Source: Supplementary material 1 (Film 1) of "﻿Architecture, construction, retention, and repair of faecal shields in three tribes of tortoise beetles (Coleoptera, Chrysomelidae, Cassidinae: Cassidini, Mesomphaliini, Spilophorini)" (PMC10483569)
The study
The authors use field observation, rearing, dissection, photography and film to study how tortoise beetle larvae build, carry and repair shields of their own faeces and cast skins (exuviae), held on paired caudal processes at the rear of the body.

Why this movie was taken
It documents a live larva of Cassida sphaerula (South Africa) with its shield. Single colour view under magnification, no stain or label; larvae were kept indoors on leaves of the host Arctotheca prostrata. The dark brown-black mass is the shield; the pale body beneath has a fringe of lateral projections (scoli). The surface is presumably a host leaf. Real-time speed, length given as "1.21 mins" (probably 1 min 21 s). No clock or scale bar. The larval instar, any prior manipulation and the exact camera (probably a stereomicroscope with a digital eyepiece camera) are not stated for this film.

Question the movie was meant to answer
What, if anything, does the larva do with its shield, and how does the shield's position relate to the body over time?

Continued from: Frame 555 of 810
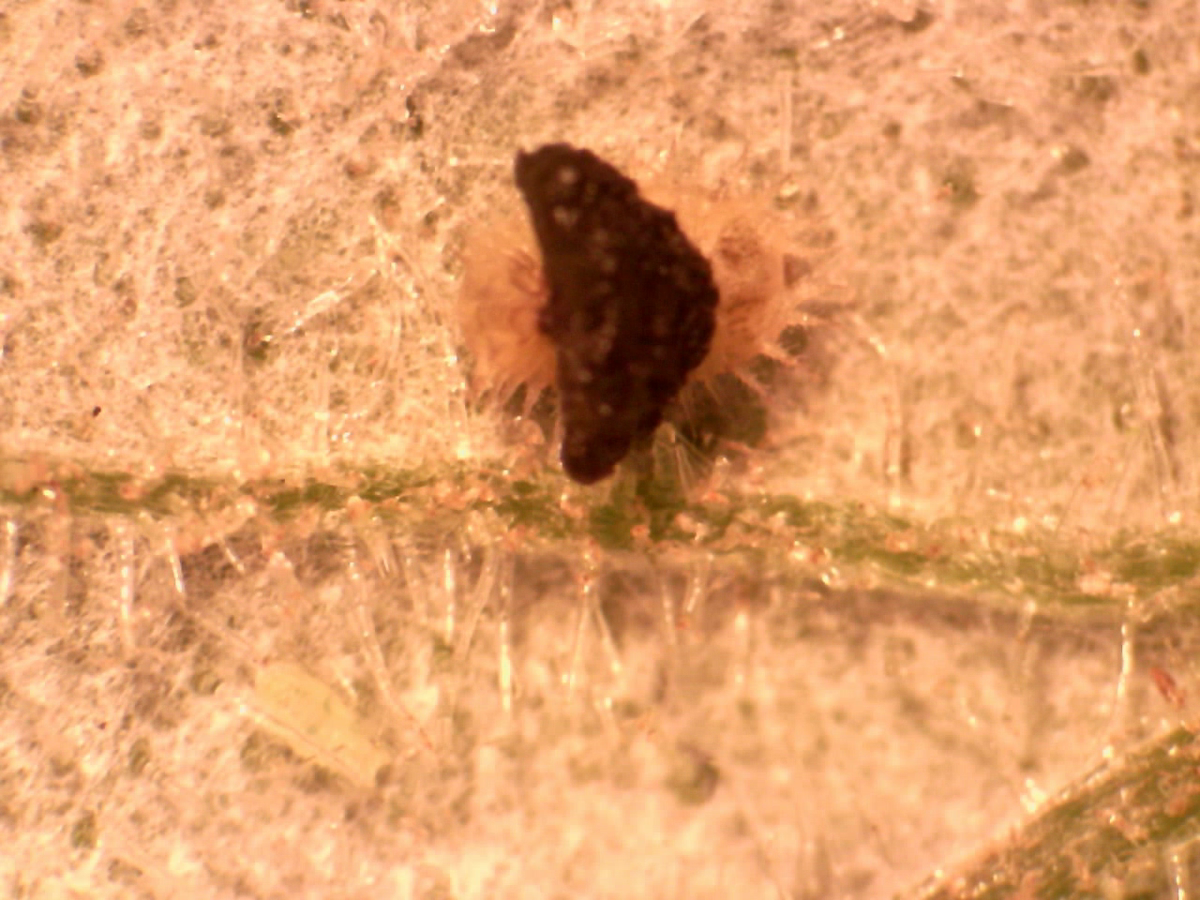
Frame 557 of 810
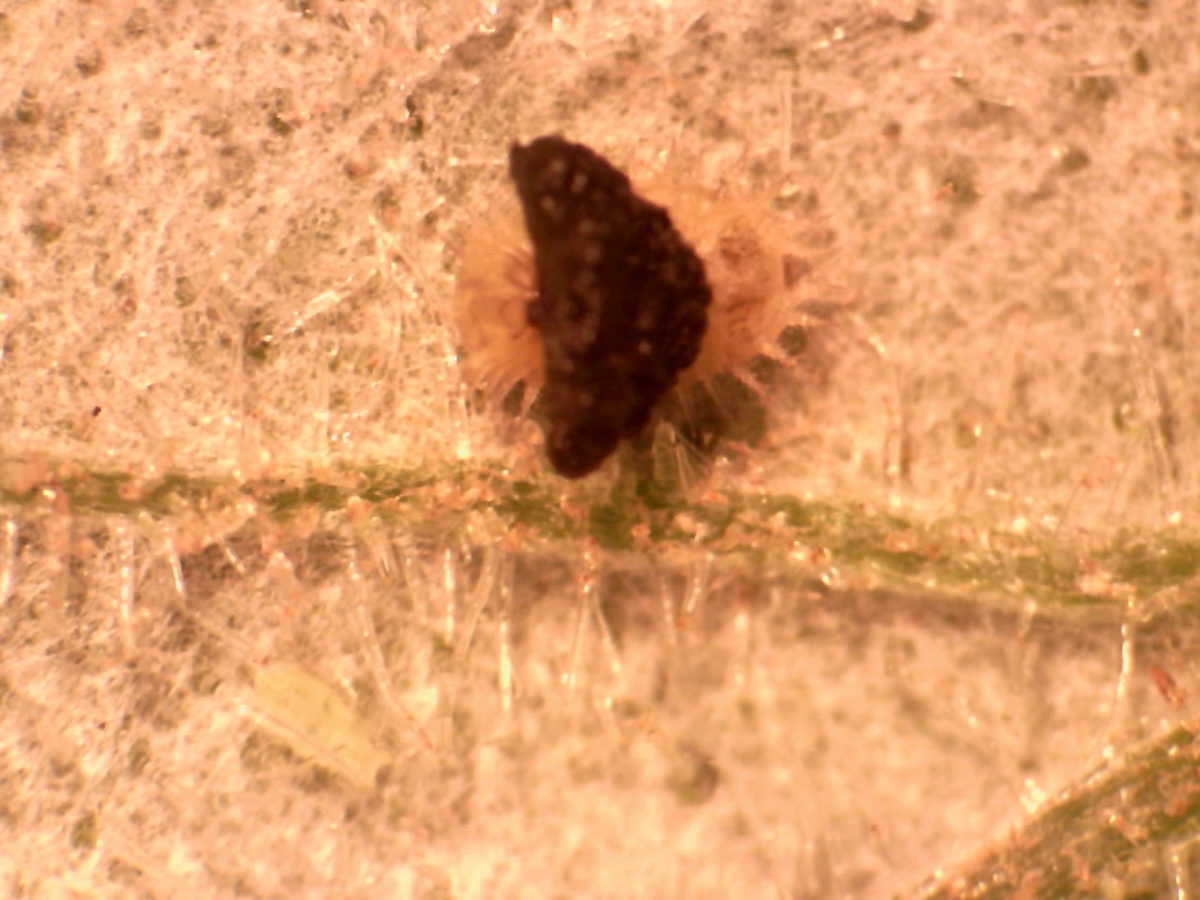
The larva lets its shield slip a little further rearward over about two-tenths of a second, continuing the drift that ended its last mid-trunk hold, though faster. The front scoli and the markings near the head stay fixed against the leaf, so the legs probably keep their grip. The reddish-brown attachment travels rearward with the load, while the rear margin extends only slightly. The base of the caudal processes is therefore moving with the abdomen tip, which is probably beginning to uncurl as its flexor muscles relax or opposing muscles pull.

The shield's rear edge shifts more than its bulging front edge, especially at the end nearest the vein, so its face broadens there. That fits a small change of tilt with a slight twist, rather than a pure slide. An earlier full swing had a similar gentle lead-in, so this may be another beginning, but the movement is still small enough to be a postural adjustment.

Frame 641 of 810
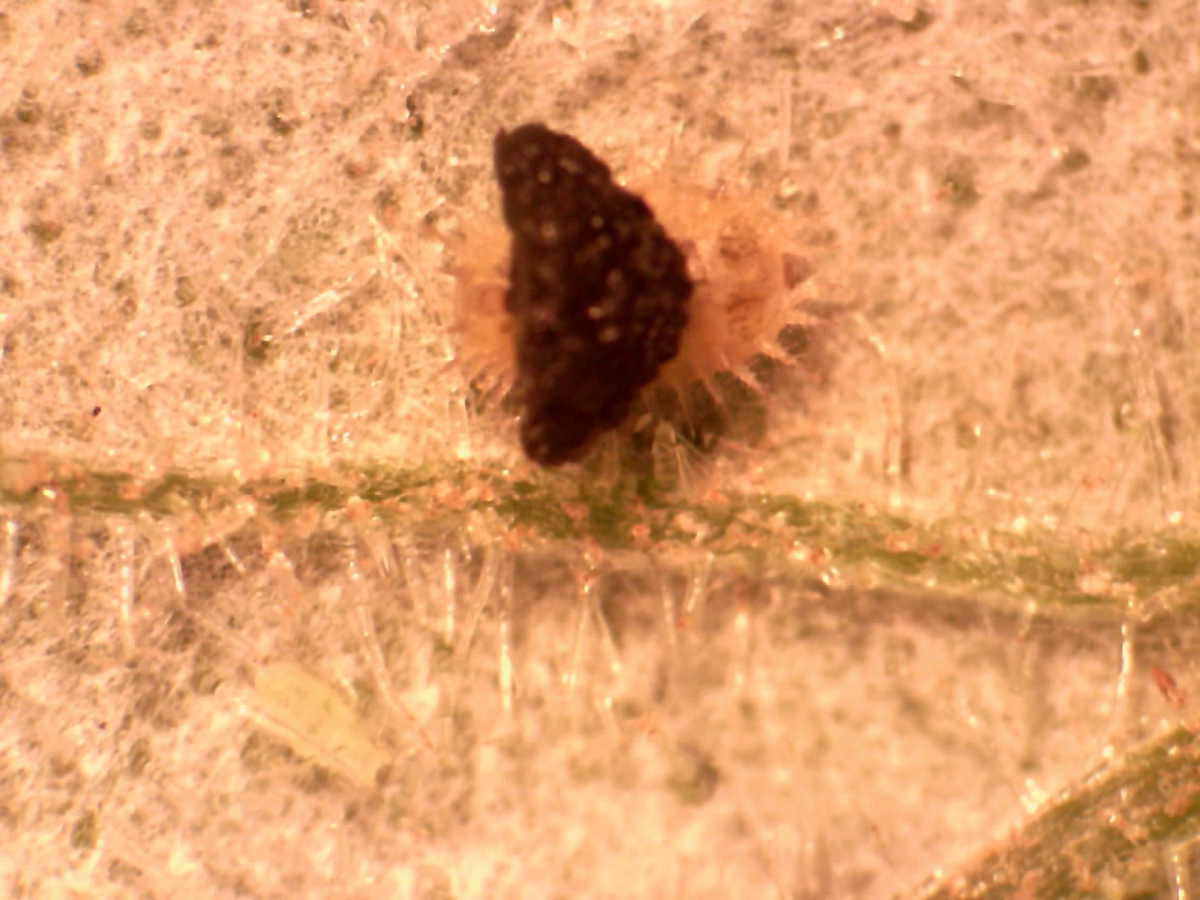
The larva holds its shield over mid-trunk for about eight more seconds and lets it creep rearward instead of swinging it. The last slip was therefore a postural adjustment, not the start of a full stroke. The load moves only about three to four per cent of body length, rearward and slightly away from the vein. It moves fastest in the first half second, then slips on more slowly, with near-pauses, through most of the interval. The early slowing fits abdominal flexor muscles relaxing toward a new balance with opposing muscles, perhaps helped by elastic recoil of the body wall; the later uneven creep suggests that muscle tone is still being adjusted.

The reddish-brown attachment travels back with the load and stays beside its rear edge, while the smooth, folded rear surface narrows and the scoli around it become more distinct. The abdomen tip is probably uncurling slightly and lowering the load, which could also explain its sharper grains. The front scoli and front markings stay fixed, so the larva takes no visible step. This supports graded holding positions, with no attacker visible.

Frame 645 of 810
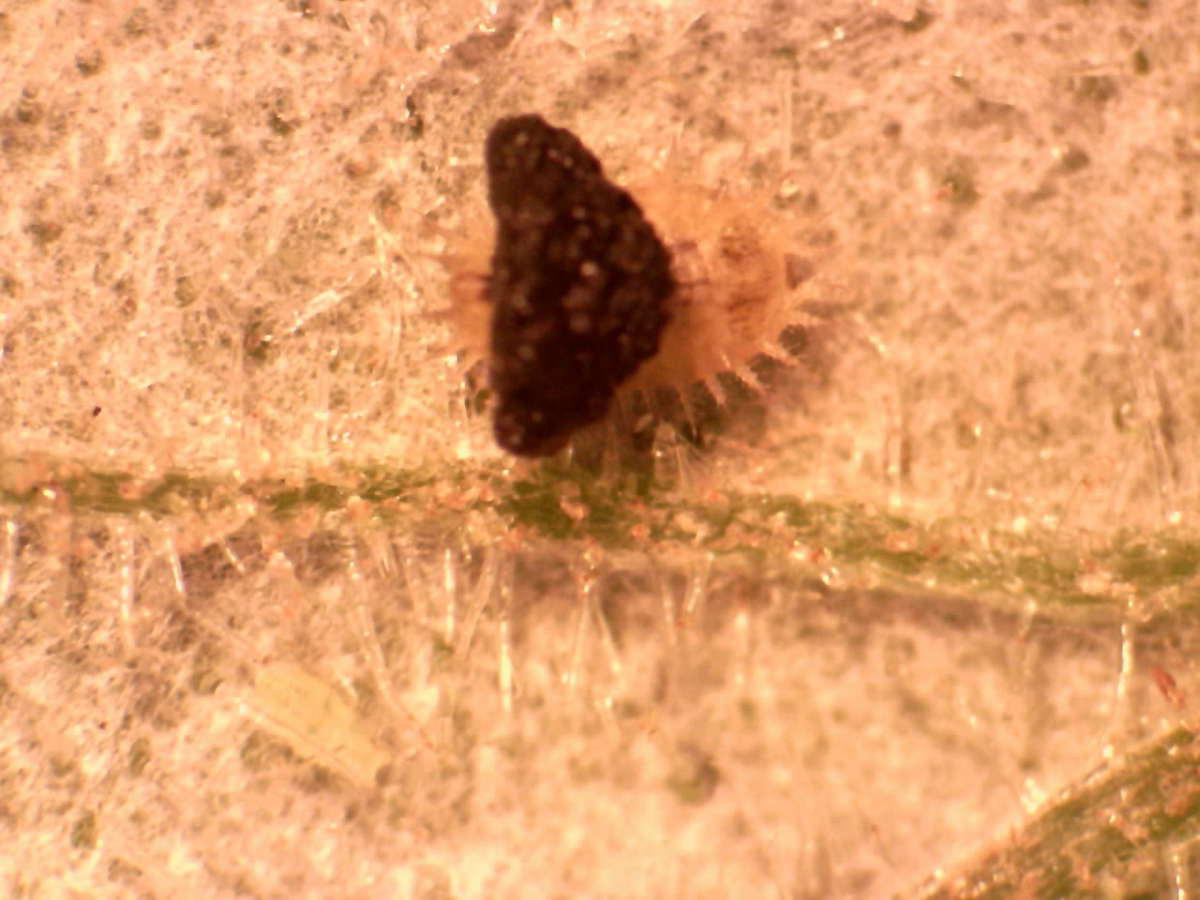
The larva ends its slow creep with a quicker rearward slip of the shield, covering about five per cent of its body length in four-tenths of a second. That is more than the whole of the previous eight-second creep, yet still a small step in carriage so far rather than a full swing off the back. The load is still moving at the end. The end of the shield nearest the vein travels farther, while the whole load shifts slightly away from the vein, which suggests a slight twist as well as a tilt.

The rear margin extends along with the load: its scoli reach farther back, and a pair of fine dark strands appears beside the reddish-brown attachment, perhaps folds or the bases of slender scoli. The abdomen tip is therefore probably uncurling further. The front scoli and the brown wedge between them stay fixed, so the legs probably hold. Mid-trunk carriage thus shifts in both slow drifts and quick slips; gradual muscle relaxation alone does not easily explain this one, which may be an active adjustment or the lead-in to a swing.

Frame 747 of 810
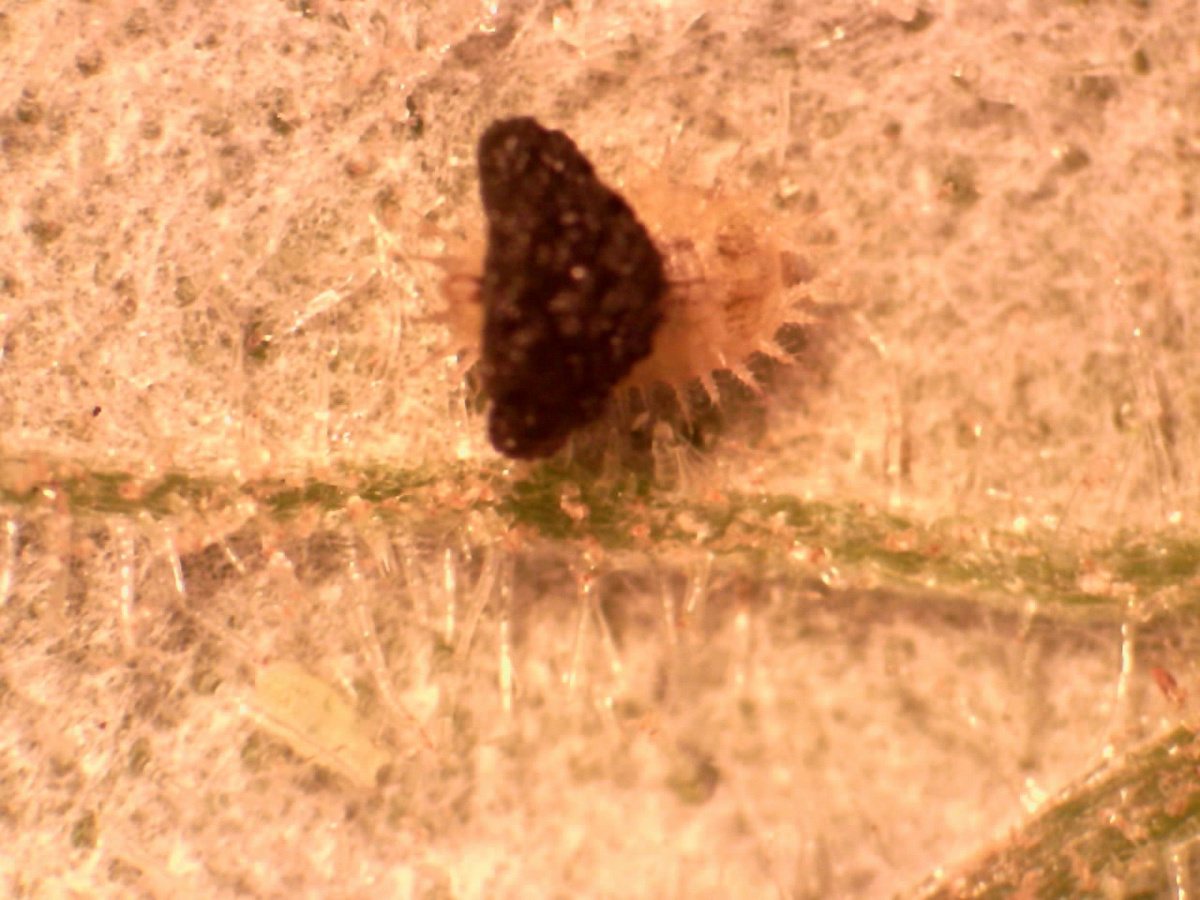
The larva settles its shield over the middle of its trunk and holds it there, so the last quick slip was another postural adjustment rather than the lead-in to a swing. The slip dies away in about half a second; the load creeps slightly farther rearward until about three seconds in, then stays almost still for roughly seven more. A quick slip fading into a slow creep also followed the previous adjustment. That pattern fits a brief change in abdominal muscle activity followed by gradual settling to a new balance of muscle tension, body-wall elasticity and haemolymph pressure, though none of these can be seen directly.

The front scoli and the brown wedge between them barely move, so the larva takes no visible step. The shield's face and the exposed attachment hardly change, which suggests that the abdomen tip keeps much the same curl and tilt. The small pale, insect-like body across the vein also stays motionless, so it gives no sign of provoking the larva here.

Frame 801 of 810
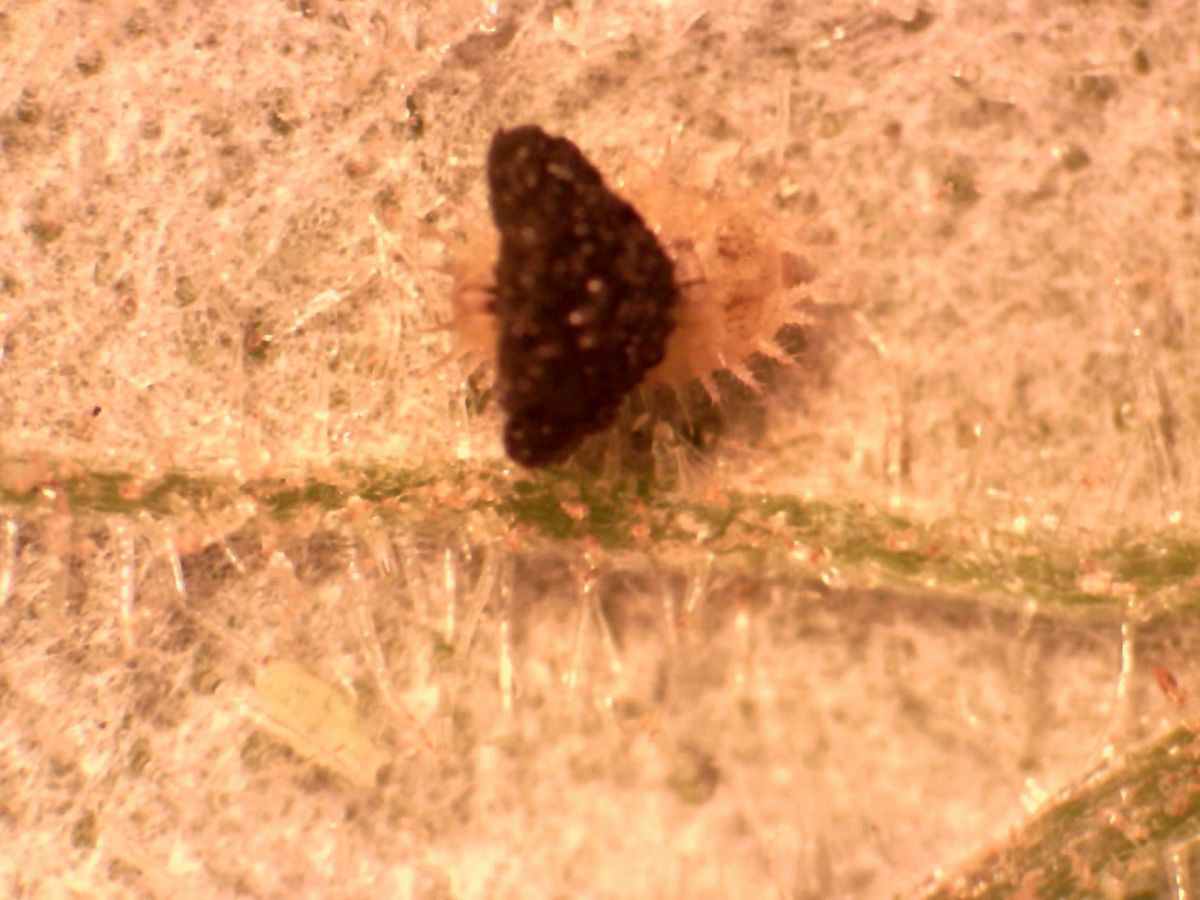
The larva keeps its shield over mid-trunk for about four and a half more seconds, bringing this nearly still hold to over eleven seconds. It then draws the load slightly forward and toward the vein within about the last second. The shift begins gently and grows, and it reverses the rearward drift and slips that followed the forward throw.

The rear scoli and reddish-brown attachment move forward with the shield, while the front scoli, the brown wedge between them and the mid-trunk markings stay put. The abdomen tip is therefore probably shortening or curling again and bending slightly sideways, while the legs keep their grip. The shield's outline hardly changes, so its tilt alters little. Because this runs against the earlier settling, renewed contraction of abdominal muscles explains it better than passive relaxation. A slight forward easing also preceded the big forward throw, but small shifts have often led nowhere, so this could be either a lead-in or a postural correction. No attacker is visible.

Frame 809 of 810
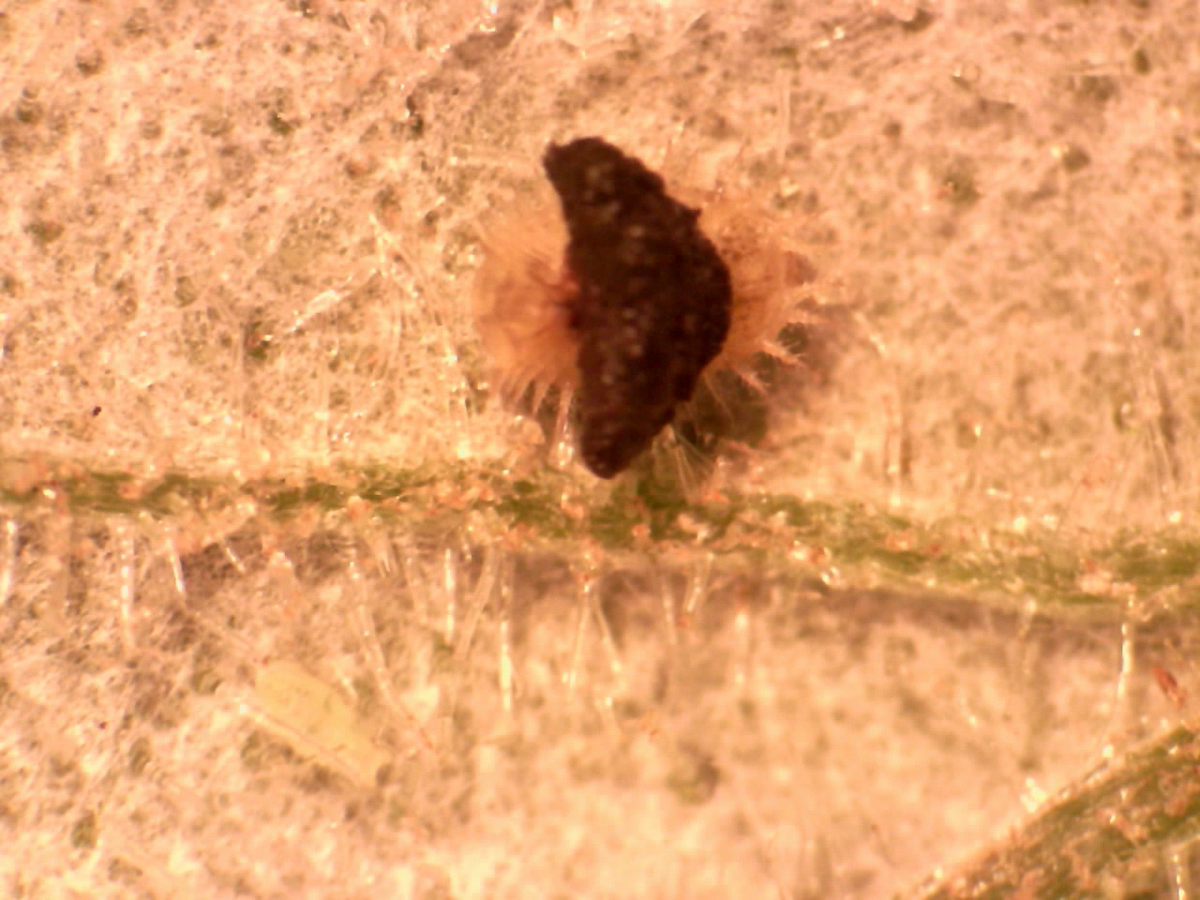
The larva curls its abdomen and lifts the shield forward over the front of its trunk, so the forward creep noted last time was the lead-in to a real stroke. The load edges forward unevenly for about six-tenths of a second, then travels about an eighth of the body length in the last two-tenths, several times faster. The film ends here, so it does not show where the stroke stops. The rear margin draws forward and becomes a rounded surface with folds converging on the reddish-brown attachment, as in the earlier throw, again pointing to strong contraction of abdominal flexor muscles. The shield narrows along the body axis and its grains soften without clear streaking, so it has probably tipped upward out of focus.

The front scoli and the brown wedge between them stay put and partly exposed, so the legs probably hold; the load has not come as far forward as in the earlier throw, but the stroke may be unfinished. Across the movie, the larva actively repositions an intact shield through flicks, sustained holds and small adjustments, with no visible attacker; a defensive function is plausible but not shown here.

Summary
The larva carries faeces and probably cast skins as one cohesive load, moving it mainly by bending and stretching the abdomen tip while hidden legs probably grip the leaf. Abdominal muscles and haemolymph pressure probably supply the force. The larva began with the shield over its back and turned its body by about 8 s, jerking the shield briefly rearward near 6.5 s. It shifted the load slightly rearward near 8.5 s and swung it off its back at 15 s, returning it each time while the front of the body turned a little further. Near 25 s it tipped the shield fully behind it for about 4–5 s, stretching out a blunt, probably head, lobe, then brought the shield forward by 31–32.5 s as the lobe withdrew. It tipped the load back again, sweeping it sideways, and held it there for about 11 s, until about 49 s. It then threw the shield over its front in about 0.6 s, curling its abdomen strongly, and relaxed over about 2 s. Slow drifts and quick slips followed at mid-trunk, including a hold of over 11 s, before a new forward stroke near 80.5 s that the film's end cuts off. The shield stayed visibly intact.

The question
The movie partly answers the question. It clearly shows that the larva actively moves its shield relative to its body: the load lies over the back in frame 247, behind an almost bare trunk in frame 447, over the front in frame 497 and over mid-trunk in frame 557. Frames 251–255 and 491–497 catch fast strokes. The larva can hold rearward and mid-trunk positions for about eleven seconds each, so neither is clearly the only resting posture. During most strokes the front stays anchored while the rear margin moves, which points to abdominal flexion. The film does not show why: no attacker, contact or other trigger is visible, and one larva cannot show typical behaviour. The small pale body across the vein never moves relative to the leaf.

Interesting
1. The larva throws the shield forward by about four-fifths of its body length in 0.6 s, but takes about 2 s to let it back by a fifth (frames 491–519). This could mean active flexion followed by controlled or elastic relaxation. I am fairly sure of the speed difference, but not of its cause. Side-view high-speed film with muscle recordings, comparing loaded and unloaded larvae, could test it.

2. Gentle shifts preceded several strokes (frames 239–255, 485–497, 785–809), but others led only to new holds. They may prepare posture or grip, or reflect graded muscle control. I am fairly sure of the pattern, but unsure that it is preparatory. Repeated trials could test whether shift speed predicts a stroke, with leg grip filmed from below.

3. The larva bared its back twice but behaved differently each time. In the shorter hold a blunt, probably head, lobe came out beyond the front scoli and withdrew as the shield came forward (frames 271–313). In the longer hold it stayed withdrawn, and the trunk stretched by about three per cent, opening its rear folds and broadening a dark midline (frames 447–465). Head extension may go with probing or feeding, and the stretch with adjusting the load. I am sure of the exposure and the stretch, fairly sure that the lobe is the head, and guessing at the functions. Side views of the mouthparts and abdomen, plus controlled touch or air puffs, could separate them.

